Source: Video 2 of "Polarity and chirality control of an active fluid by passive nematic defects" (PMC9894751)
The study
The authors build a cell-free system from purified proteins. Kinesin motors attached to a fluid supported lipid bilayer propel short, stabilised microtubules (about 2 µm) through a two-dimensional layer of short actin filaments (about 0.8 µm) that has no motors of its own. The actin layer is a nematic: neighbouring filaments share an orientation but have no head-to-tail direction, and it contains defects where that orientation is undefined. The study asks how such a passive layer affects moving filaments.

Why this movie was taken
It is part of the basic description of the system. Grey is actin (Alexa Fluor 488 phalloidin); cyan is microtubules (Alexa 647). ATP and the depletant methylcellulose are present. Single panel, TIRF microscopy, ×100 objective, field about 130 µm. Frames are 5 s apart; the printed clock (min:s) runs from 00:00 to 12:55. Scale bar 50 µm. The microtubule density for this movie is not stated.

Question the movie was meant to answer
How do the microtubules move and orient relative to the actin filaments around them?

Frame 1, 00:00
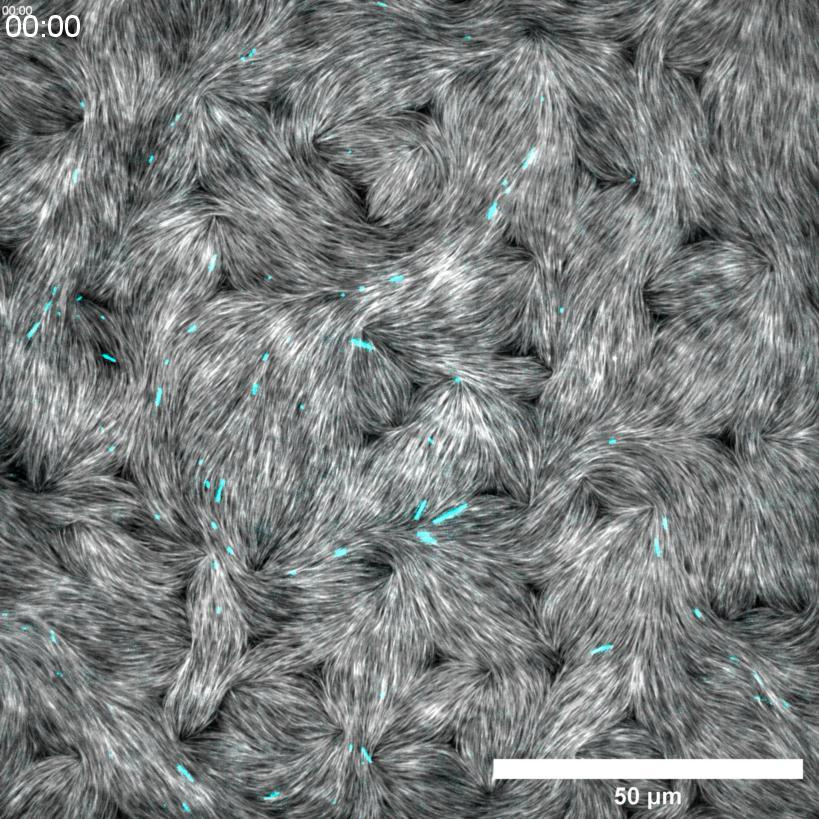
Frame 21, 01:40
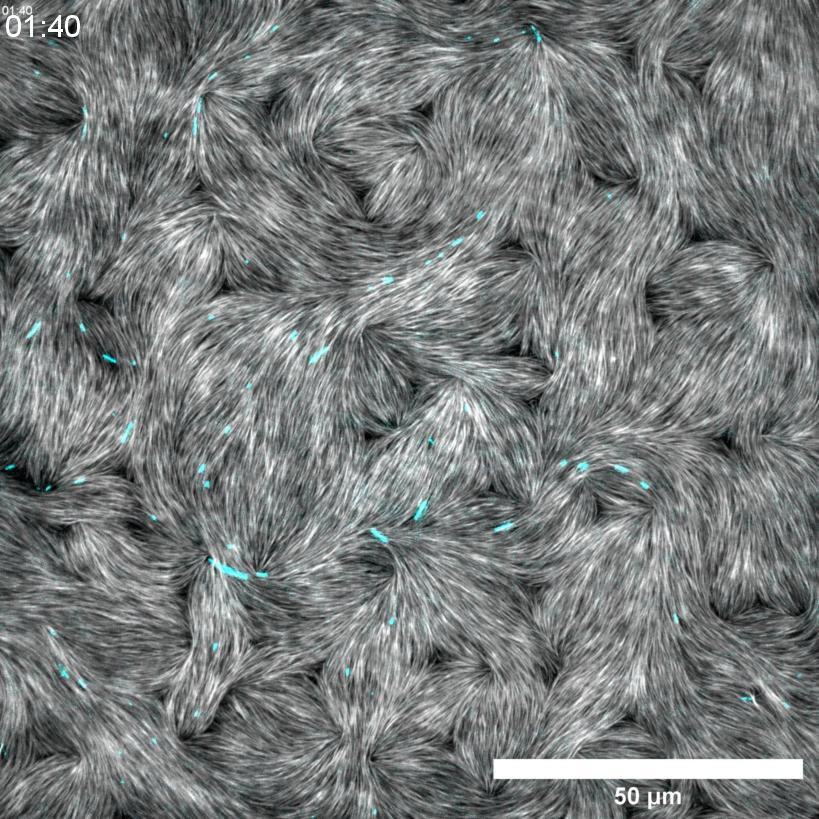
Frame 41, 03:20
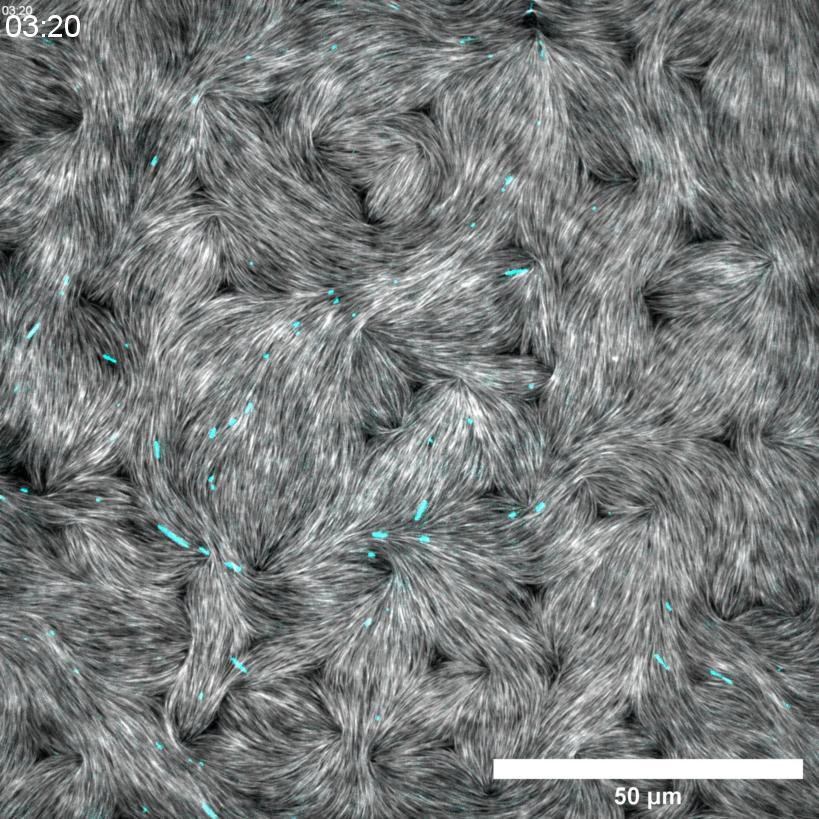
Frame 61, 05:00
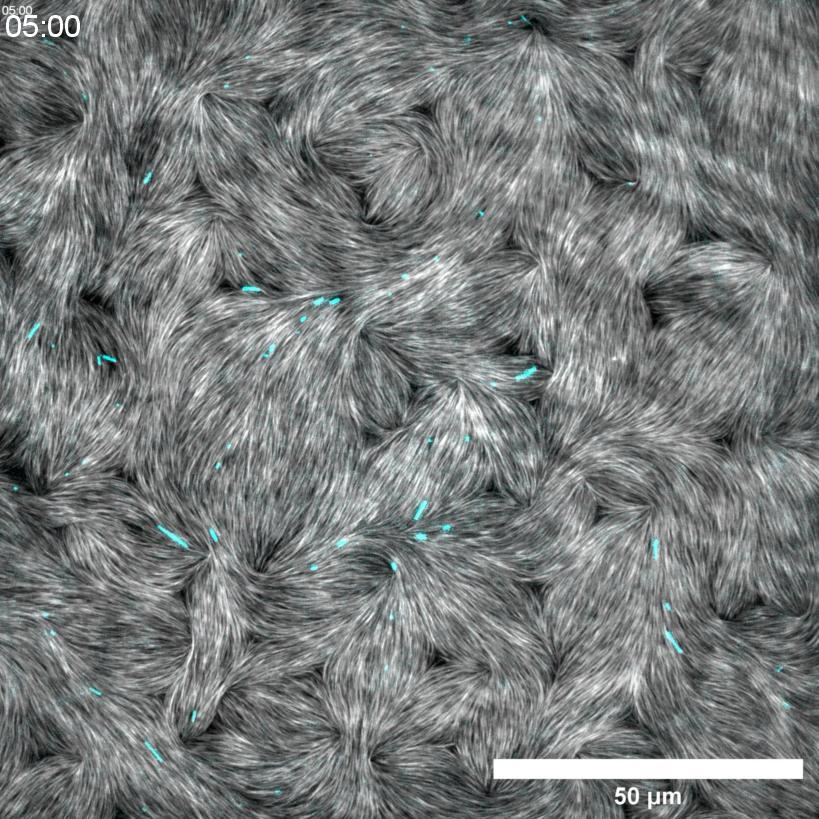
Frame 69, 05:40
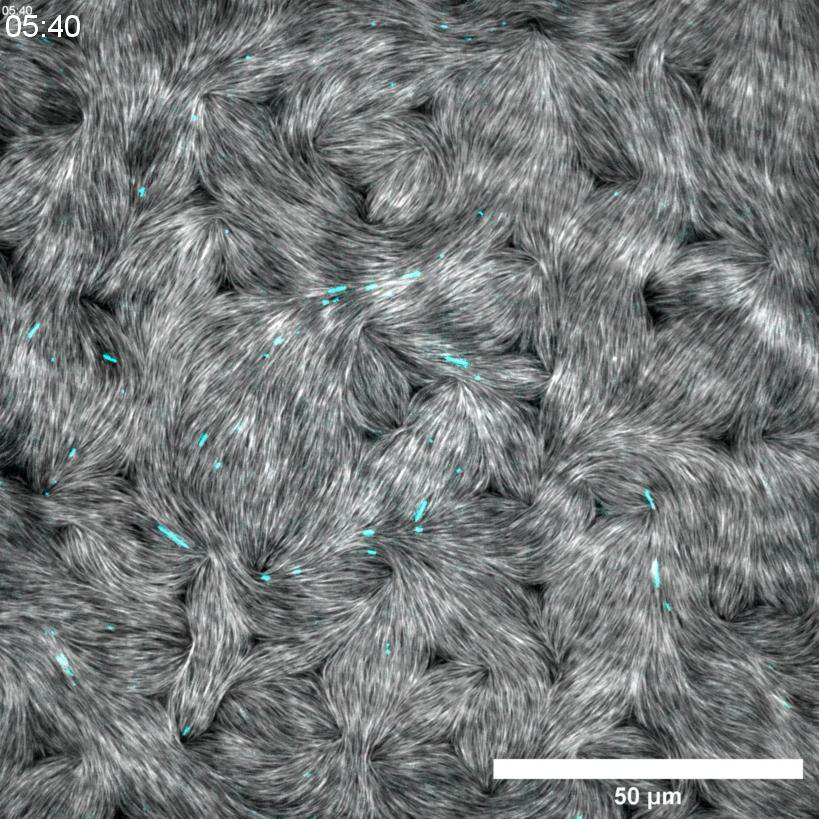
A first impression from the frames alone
An apolar actin layer carries nearly one-way microtubule traffic. Seen: microtubules sharing a stretch of busy lane travel the same way in about 95% of cases (earlier measurement), against about 66% expected if each chose at random. Opposite travel does occur, with a head-on meeting near 12:50. Established: a nematic has no head or tail, so it can set the line of travel but not the direction. Inference: defects and bends may act as sorters. The hairpin at the central defect turned an opposing microtubule into the prevailing stream at 07:00 and again by 12:55, so defect layout could convert apolar guidance into local polar order even at sparse density. Few sources, or the same microtubules being counted repeatedly, could give the same result.

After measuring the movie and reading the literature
Directionless filament layer creates one-way microtubule traffic
Microtubules gliding through an actin layer with no built-in direction share lanes about 96% one way in this movie, and simulations on the measured layer say its folds and defects are enough to set that direction, which is the main result the source paper already reports.

Gliding microtubules have a head and a tail; the actin layer they plough through does not. One would expect two-way traffic along any favoured track. The first reader saw nearly one-way traffic, suspected defects act as sorters, and warned that few sources or repeated counting could mimic it.

The observation holds. With each tracked microtubule counted once per 2.6 µm patch, 96.5% of 1,756 passages follow the local majority, against 67 +/- 2% when whole tracks get random polarity. Filaments present in the first frame agree in 322 of 323 bin pairs; tracks starting more than 33 µm apart agree in 93%. It is not absolute: 51 of 332 patches are mixed, a cruder neighbour count gives 89%, and a head-on meeting occurs near 12:50. Both named hairpin events turn into the stream.

The mechanism is supported by modelling, not by manipulation. Non-interacting walkers, released at random with random polarity on the measured director and given the paper's parameters, travel the observed way in 85-87% of lane bins; sixty shifted or mirrored fields give 51 +/- 6%, at most 66%. Strength differs between lanes, some being barely above zero, and a null field can also score nine of nine lanes, so the bin comparison carries the argument. Removing walkers near +1/2 cores lowers agreement to 70-73%, while removal near -1/2 cores does nothing. Thus +1/2 regions contribute. Removal also shortens runs, so this is no clean lesion, and only one field was simulated.

Other movies agree. Video 3's two panels are 96% and 99.8% one-way; in Video 6 order climbs from chance to about 90% as the actin layer forms; Video 4, without actin, stays at chance under the same tracker. Crowding is not needed at 0.003 microtubules per µm².

This is the source paper's central result. At that same density it reports filaments funnelled onto one path in one direction (Fig. 2d), 14 of 15 leaving a defect the same way (Fig. 4e), and simulations on the extracted field recovering polarity (Fig. 5; Supplementary Figs 10-12). Even my side idea, that splay alone can make lanes polar, is in Supplementary Fig. 9A. The Video 2 legend mentions only alignment, so what remains is a lane count for one film: confirmation, not discovery.

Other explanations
1. Few sources or repeat counting. For: conveyor-like routes fed from the margins; edge-only release also gives the right direction in up to 93% of bins, so it does not discriminate. Against: once-per-track counting, starts >33 µm apart, and bulk release at random polarity works. As sole cause about 4%; it probably affects the exact percentage.
2. MT-MT alignment or collisions. For: crowding and depletant are present. Against: density only 0.003 per µm²; non-interacting walkers suffice; no order in Video 4; Supplementary Fig. 12. About 2%.
3. Earlier MT traffic shaped the actin field before recording. Against: a director holds no head-tail sign; the paper says actin recovers after passage. But Supplementary Fig. 5 says sparse actin can be aligned by streams, and the start of this movie is already patterned, so it cannot be excluded as a contribution. About 1% as main cause.
4. Tracking, drift or display artefact. Against: the same tracker returns chance in Video 4 and early Video 6. About 1%.

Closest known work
PMC9894751 (source paper, opened): same system, density, claim, mechanism and simulation test. Left over here: a once-per-track lane count for this one movie and a 60-field shifted/mirrored null; both are confirmation, not new biology. PMC7749307 (Denk and Frey, opened at passages): polar order inside nematic bands, but from collisions above a density threshold with no passive layer; different mechanism. Its references name bacteria commanded by patterned liquid crystals (Peng 2016; Turiv 2020), which I did not open. Searches in checks found nothing closer.

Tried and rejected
Repeat counting and common source. Edge-only release: reproduces directions too, so does not discriminate. Weak alignment (0.005-0.02 per px, low noise): only 67-74% of bins late in the run, worse than in the paper-calibrated runs. Near-lagless walkers gave 82%; my first reading, that splay alone might do most of the sorting, was weakened by core removal and is in any case covered by Supplementary Fig. 9A. The +1/2 arrow signs in a check were not calibrated and are not used. The last Video 6 window has 9 bins and is not relied on.

